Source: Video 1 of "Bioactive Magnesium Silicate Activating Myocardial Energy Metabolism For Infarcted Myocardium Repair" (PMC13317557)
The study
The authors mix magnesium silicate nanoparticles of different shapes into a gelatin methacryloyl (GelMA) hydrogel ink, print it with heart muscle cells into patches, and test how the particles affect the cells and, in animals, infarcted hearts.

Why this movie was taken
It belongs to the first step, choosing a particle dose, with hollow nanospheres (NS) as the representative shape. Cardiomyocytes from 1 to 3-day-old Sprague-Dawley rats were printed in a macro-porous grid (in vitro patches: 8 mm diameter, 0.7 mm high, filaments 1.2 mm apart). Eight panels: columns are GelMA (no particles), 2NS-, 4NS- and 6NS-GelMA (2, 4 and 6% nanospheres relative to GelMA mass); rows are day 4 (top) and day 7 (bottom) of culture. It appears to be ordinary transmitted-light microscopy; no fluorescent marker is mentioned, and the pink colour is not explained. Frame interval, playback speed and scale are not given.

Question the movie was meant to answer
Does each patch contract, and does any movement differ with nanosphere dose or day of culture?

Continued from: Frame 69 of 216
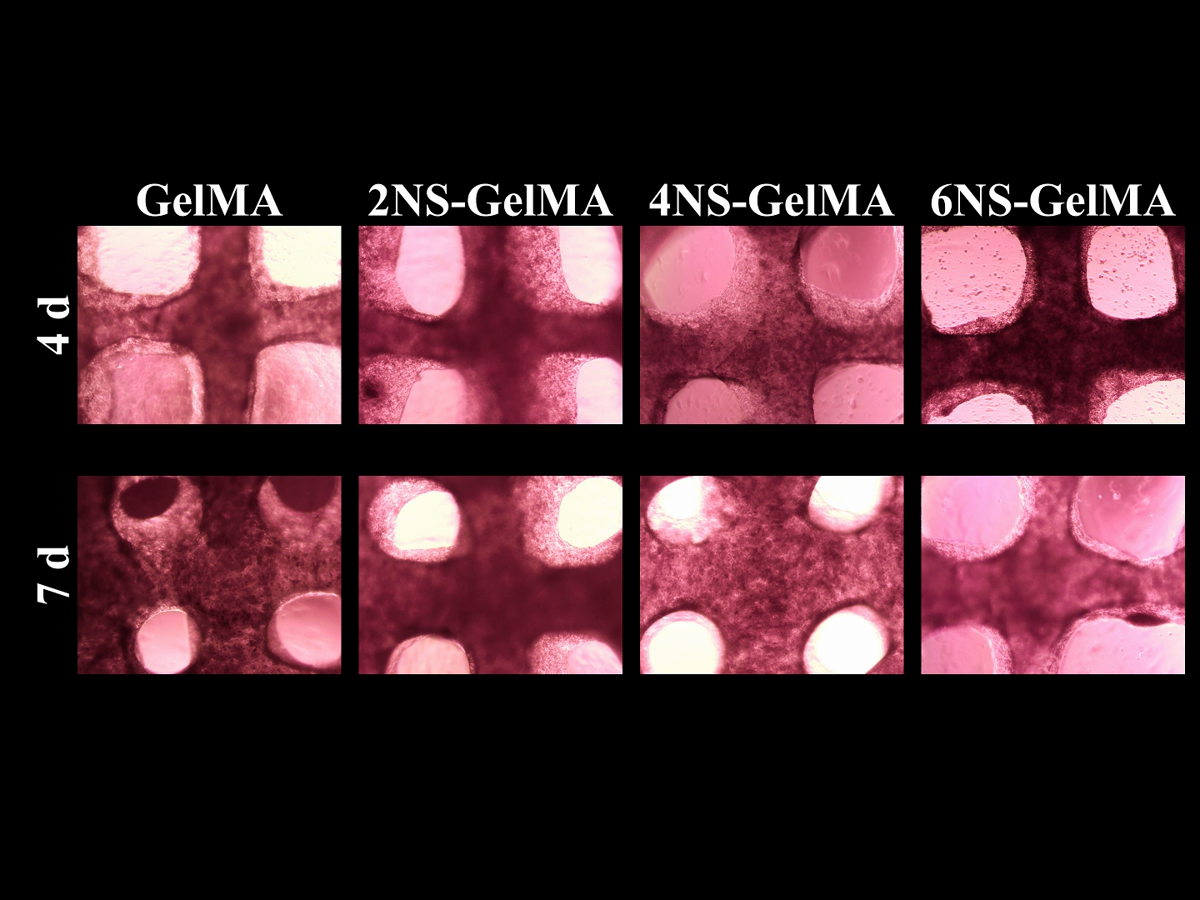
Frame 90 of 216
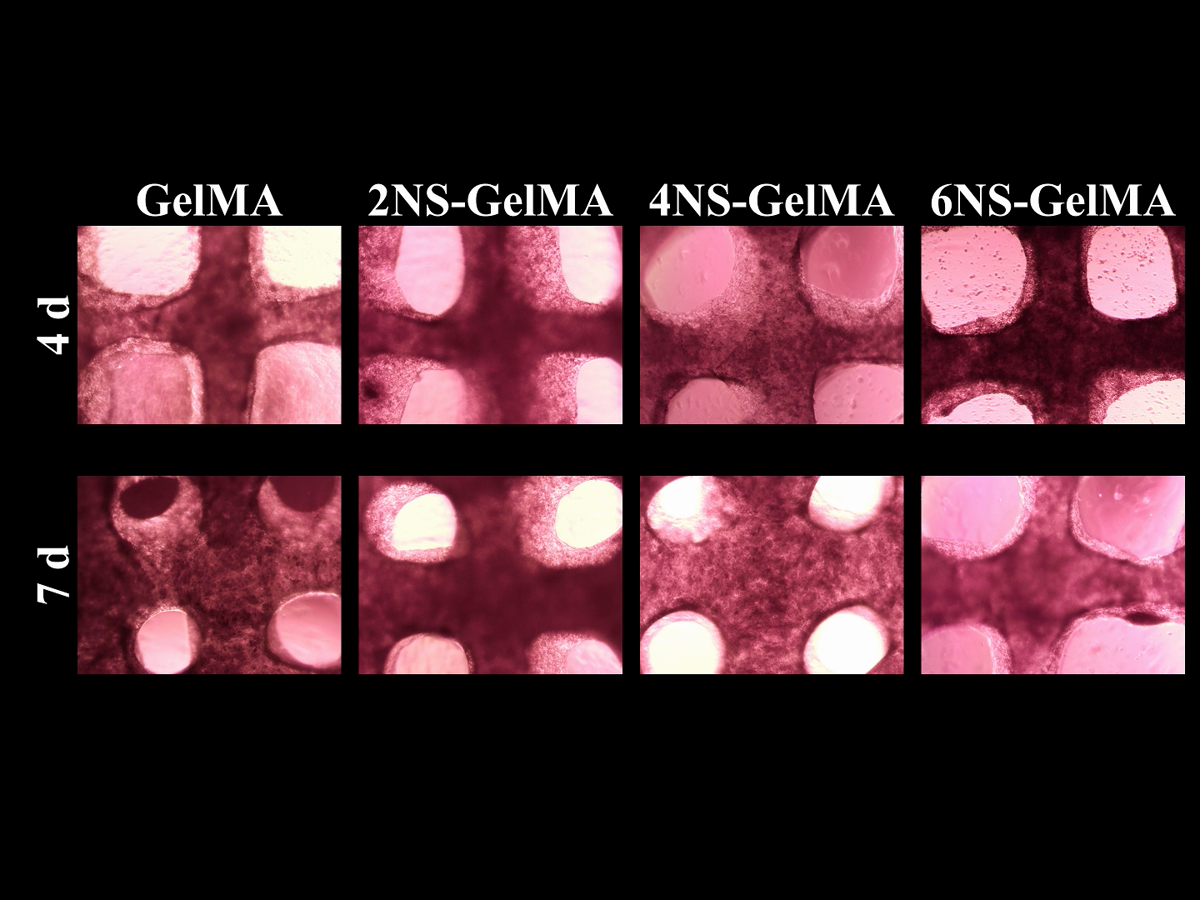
The day 7 patch with 2% nanospheres relaxes from the beat under way at frame 69, beats once more and relaxes again. Its pores are partly back by 73 and fully by 76, have begun to move at 79, are displaced at 83, and have essentially returned by 86 and this frame. Beat after beat reaches a similar position, so the same coupled cardiomyocytes are probably recruited each time and the gel recoils elastically, with no lasting deformation.

Recent onsets alternate between about ten and fourteen frames. One steady rhythm of about twelve frames, caught by an image every three or four, gives exactly this. Flat cultures of these cells also keep a stable spontaneous rate (PMC3440323).

At day 7 the doses now differ in two ways. The 2% grid travels about two and a half times as far as any other, while the particle-free, 4 and 6% grids travel about equally far. The 4% patch cycles fastest and the 6% patch slowest.

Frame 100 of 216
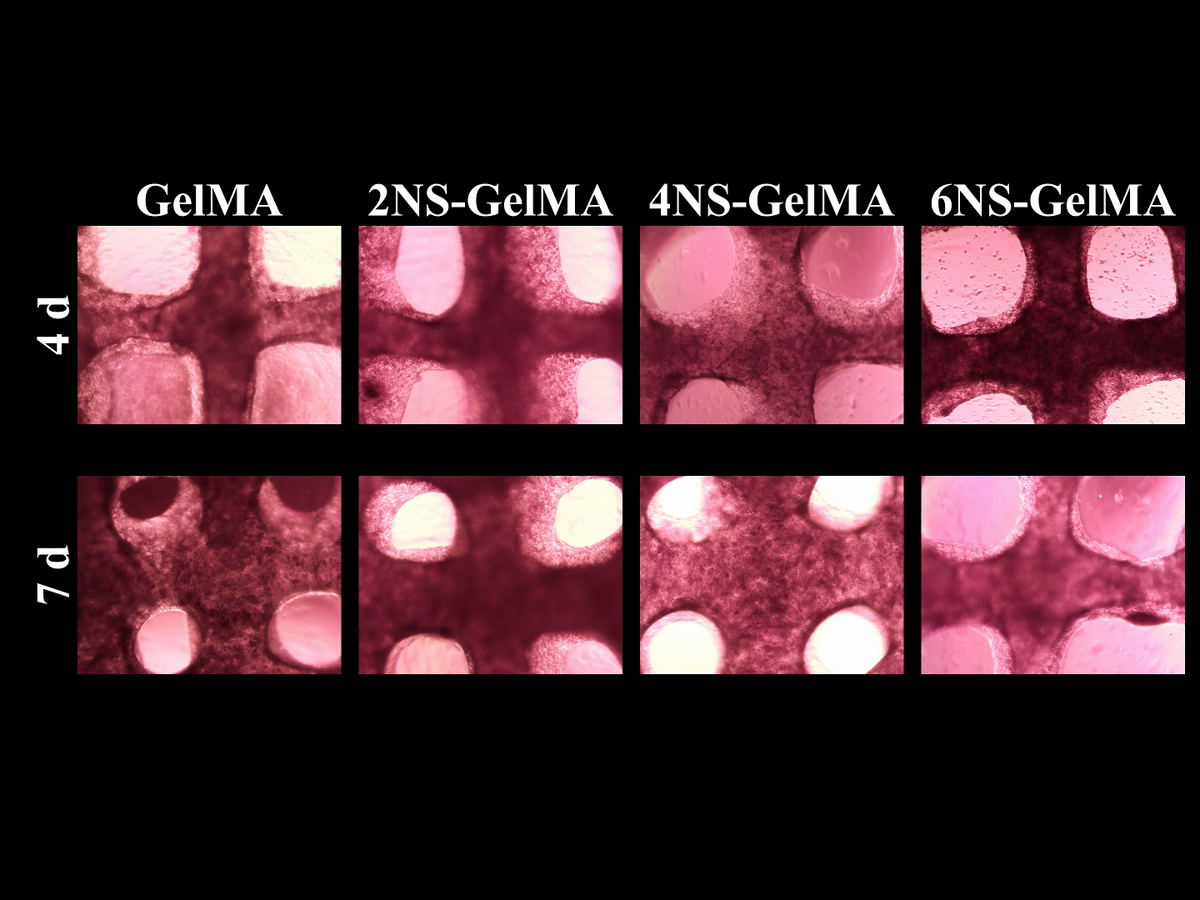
The day 7 patch with 2% nanospheres completes one more full beat and relaxes. Its pores are at rest through frame 92, displaced by 93, most of the way back by 97 and fully back by this frame. The whole field shifts nearly in step, as expected if excitation recruits coupled cardiomyocytes almost together; the images come too seldom to follow a wave of excitation across it.

This onset falls ten frames after the one at 83, which still fits the steady rhythm seen so far.

The particle-free day 4 patch also beats weakly, with displacements near frames 90 and 100 that are about half as large as those of its day 7 counterpart. Its cells are therefore already excitable at day 4. A larger movement at day 7 would fit continued spreading, sarcomere rebuilding and junction formation, but these are different fields and perhaps different patches, so growth in strength is not shown directly.

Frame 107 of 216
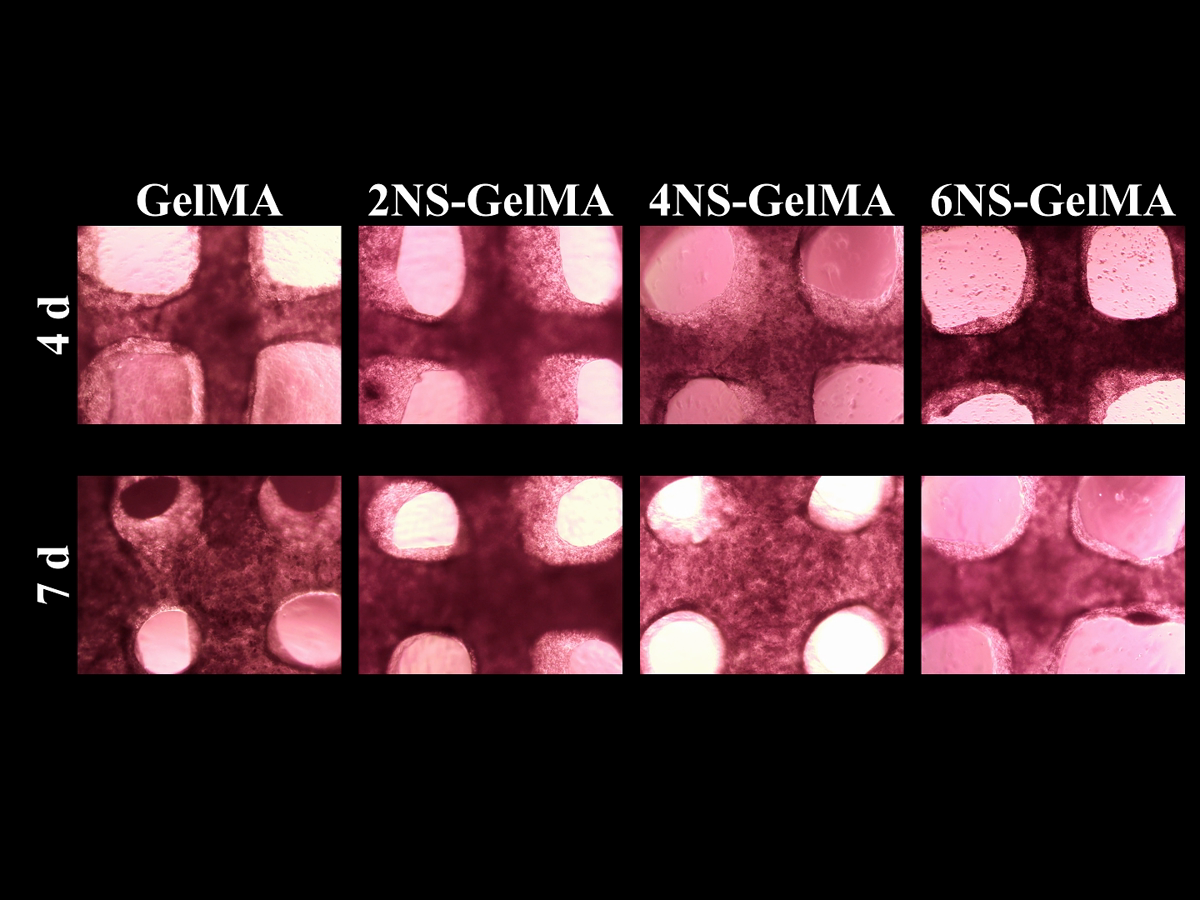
The day 7 patch with 2% nanospheres goes from rest into another contraction. Its pores are at rest at frame 100. By 103 they have already moved most of the way sideways and slightly toward the lower pores, and by this frame they have completed the swing and shifted away from the lower pores. The beat therefore develops in two steps and reverses its direction along the filament between the pores. That fits regions shortening in sequence, or one region pulling first and being overtaken by a stronger neighbour, better than one uniform tug.

The onset came about ten frames after the one at 93, with the full swing about fourteen frames after it, consistent with the same steady rhythm.

The day 4 patch at 6% remains the exception among the eight: any movement is at the limit of detection, about one twenty-fifth of that at day 7 with 2%. Its filaments are dark and dense, so cells may be present but weak, uncoupled or held by a stiffer gel.

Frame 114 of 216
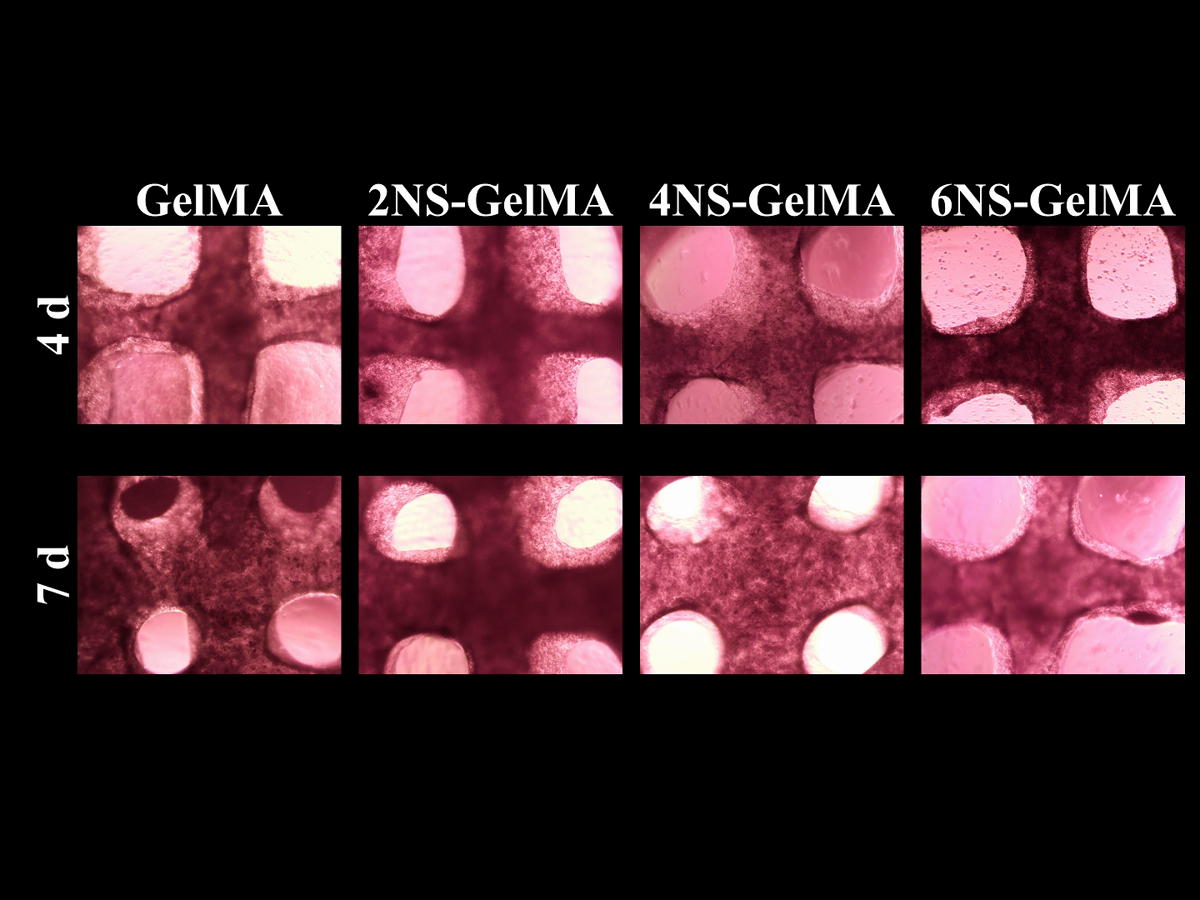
The day 7 patch with 2% nanospheres relaxes from the beat under way at frame 107. Both upper pores have come back by about frame 110, the left one away from the filament between them and the right one toward it. By this frame they have drifted slightly toward the lower pores, the position from which earlier swings have started. The gel recovers its position each time, so the deformation is elastic and the cells are not progressively compacting the grid over this short film.

The particle-free day 7 patch keeps a strikingly even rhythm, with displacements near frames 103 and 114, as does the day 4 patch at 4% (near 100 and 114), each with its own spacing. Even timing in patches with and without particles suggests that automaticity is a property of the cells, while the particles would more likely modify how strongly or how often they pull.

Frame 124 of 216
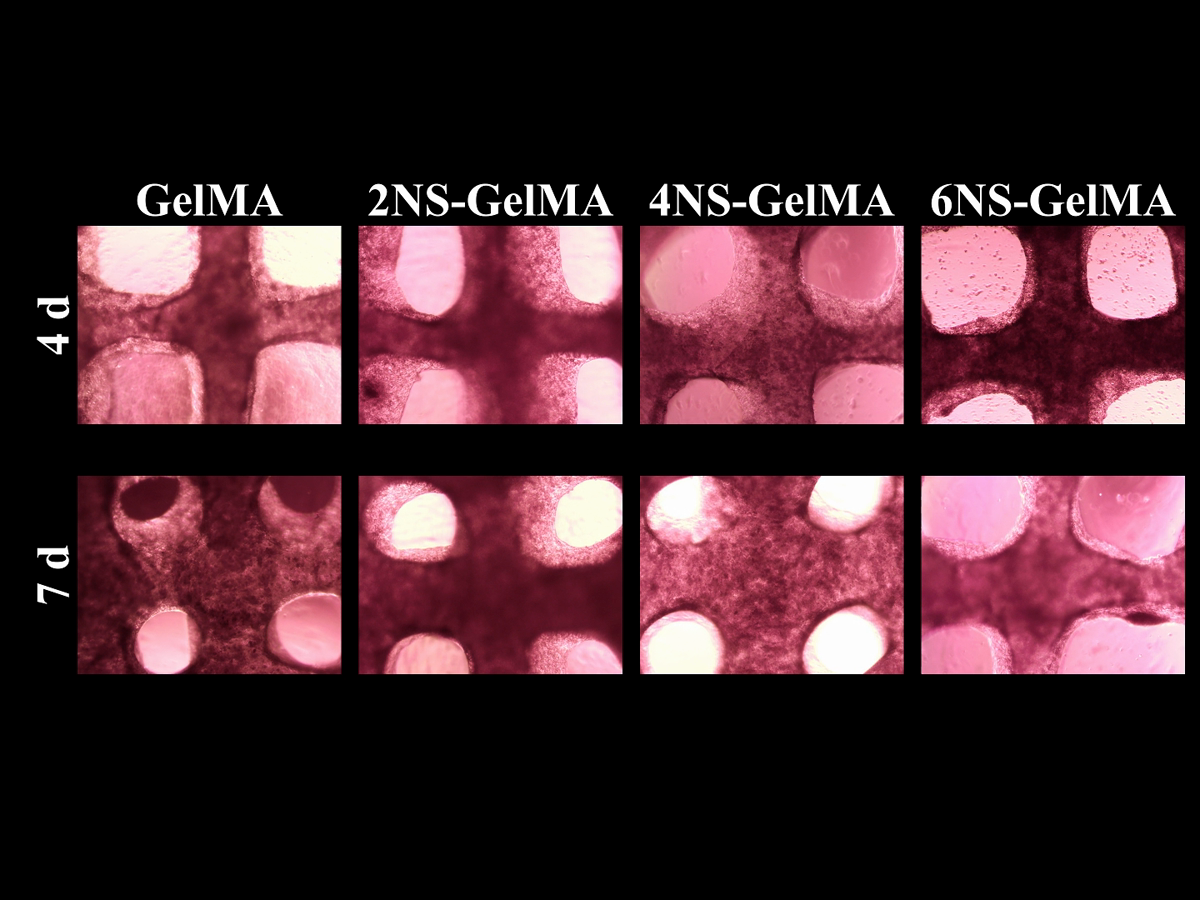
The day 7 patch with 2% nanospheres completes another whole beat. Its pores are near rest at frame 116, displaced by 117, mostly back by 121 and at rest by this frame. The lower pores take part in the swing but less than the upper ones in this beat, so strain is uneven across the grid. Cells may be denser or better coupled around the upper pores, or the gel may be held more firmly below.

This onset comes ten frames after the swing caught at 107, following a gap of fourteen. A rhythm of about twelve frames seen through images three to four frames apart explains both, so there is no sign of slowing or of irregular firing.

The day 7 patch at 6% also beats, peaking near frame 117, with longer between its beats than the 2% patch. The remaining day 7 patches continue at smaller amplitude.

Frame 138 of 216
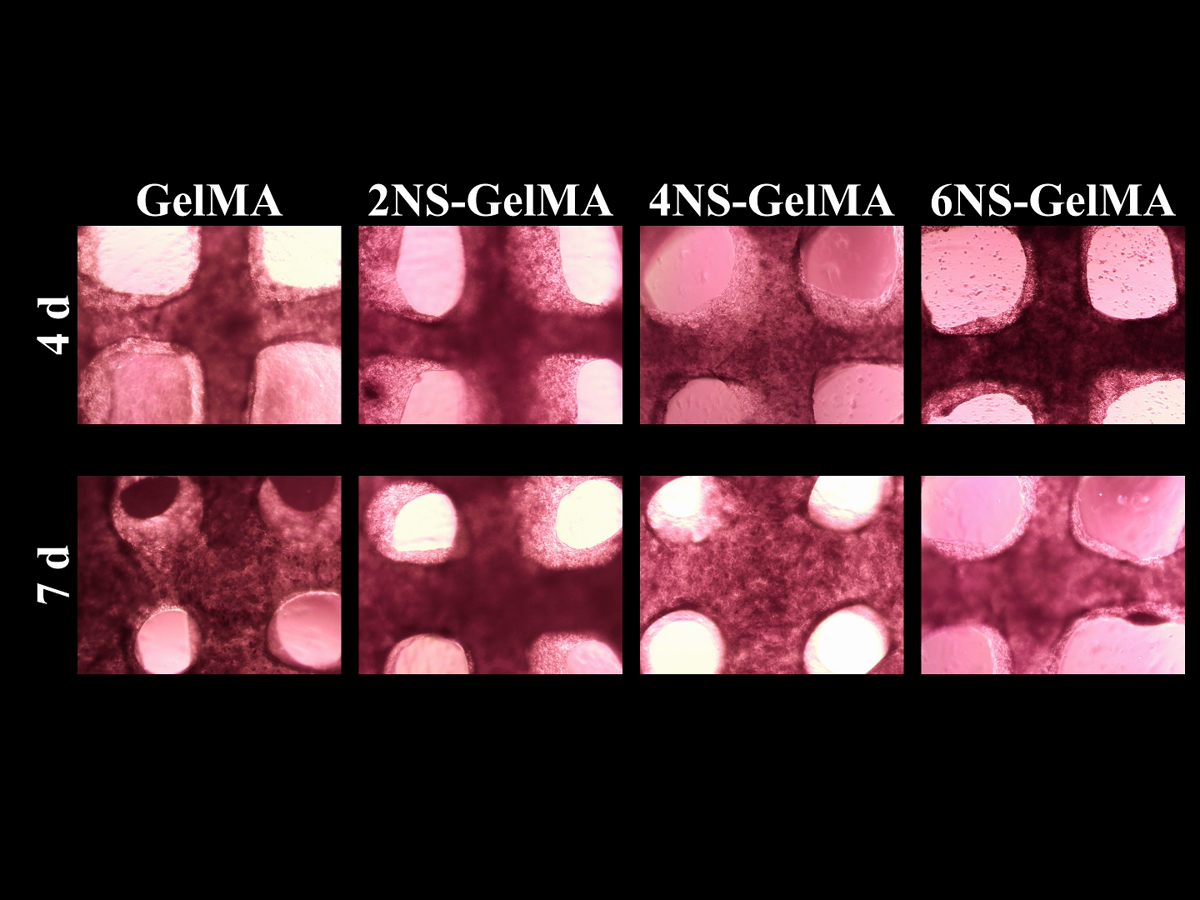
The day 7 patch with 2% nanospheres beats once more, relaxes and has begun the next movement by this frame. Its pores start sideways by about frame 127, are still displaced at 131, when they also lie furthest from the lower pores, and are back only by 134. At this frame they have crept a little in the usual sideways direction and slightly toward the lower pores, as they did before earlier swings. The displaced phase here spans two successive images, so it lasts several frames, a sizeable part of each cycle. Shortening and relaxation in this patch are therefore not brief twitches separated by long rest; movement occupies most of the beat.

The day 4 patch at 2% is also displaced twice, near frames 127 and 138, at its own slightly faster rhythm. The same dose thus drives visible contraction on both days, with more than twice the travel at day 7.

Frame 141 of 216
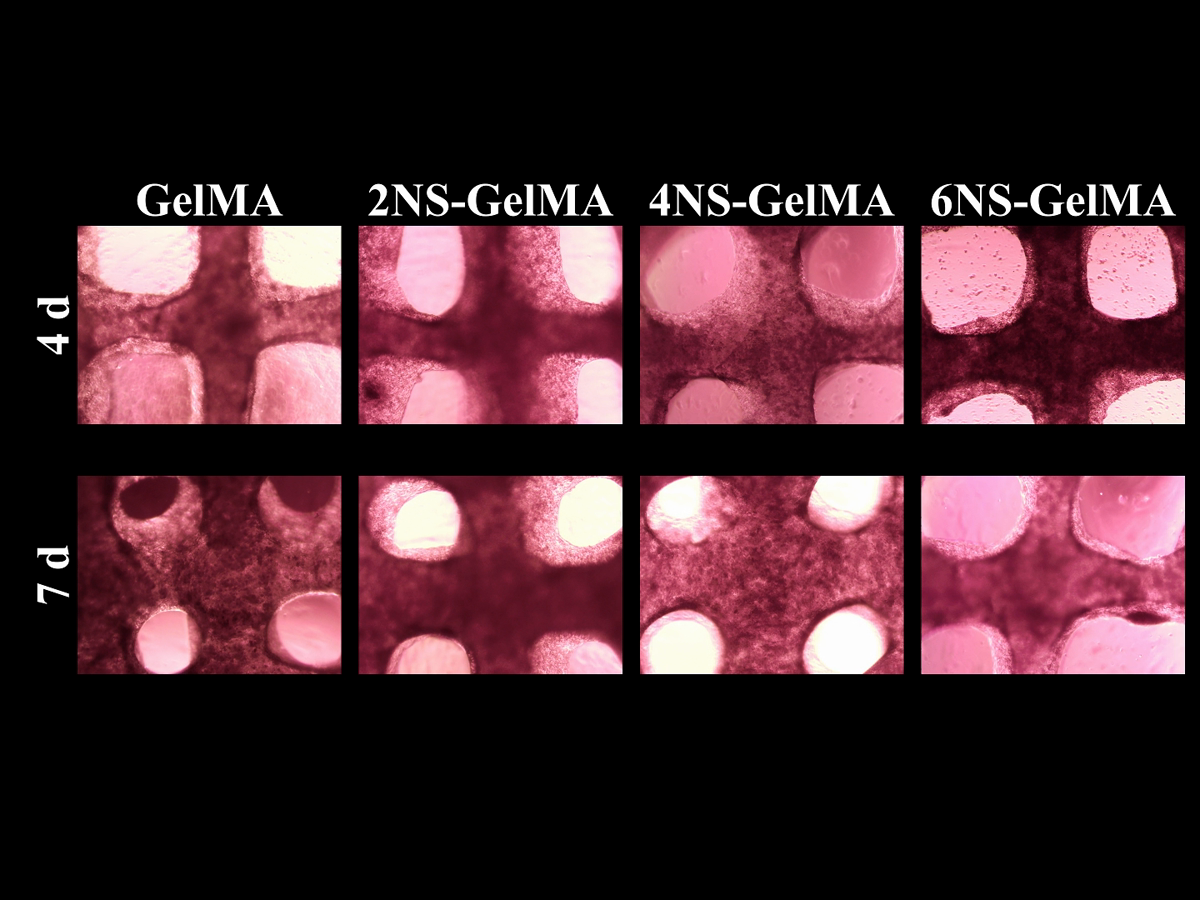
The day 7 patch with 2% nanospheres passes from the early creep into the full contraction. Frames 138 to 140 carry the same image, with the pores slightly shifted sideways and toward the lower pores. At this frame they have swung the rest of the way and moved away from the lower pores. The slow start is therefore the leading edge of this beat and not a separate failed one. It may reflect pacemaking cells and their neighbours shortening first, with most of the coupled tissue following.

Both margins of the left pore move by similar amounts, so the surrounding filament is carried as a unit. The lower pores shift sideways as well, by less on the side of the right pore, so the strain is uneven but reaches the whole field.

The other patches cannot be judged from a single new image, beyond noting that they do not swing in step with this one.

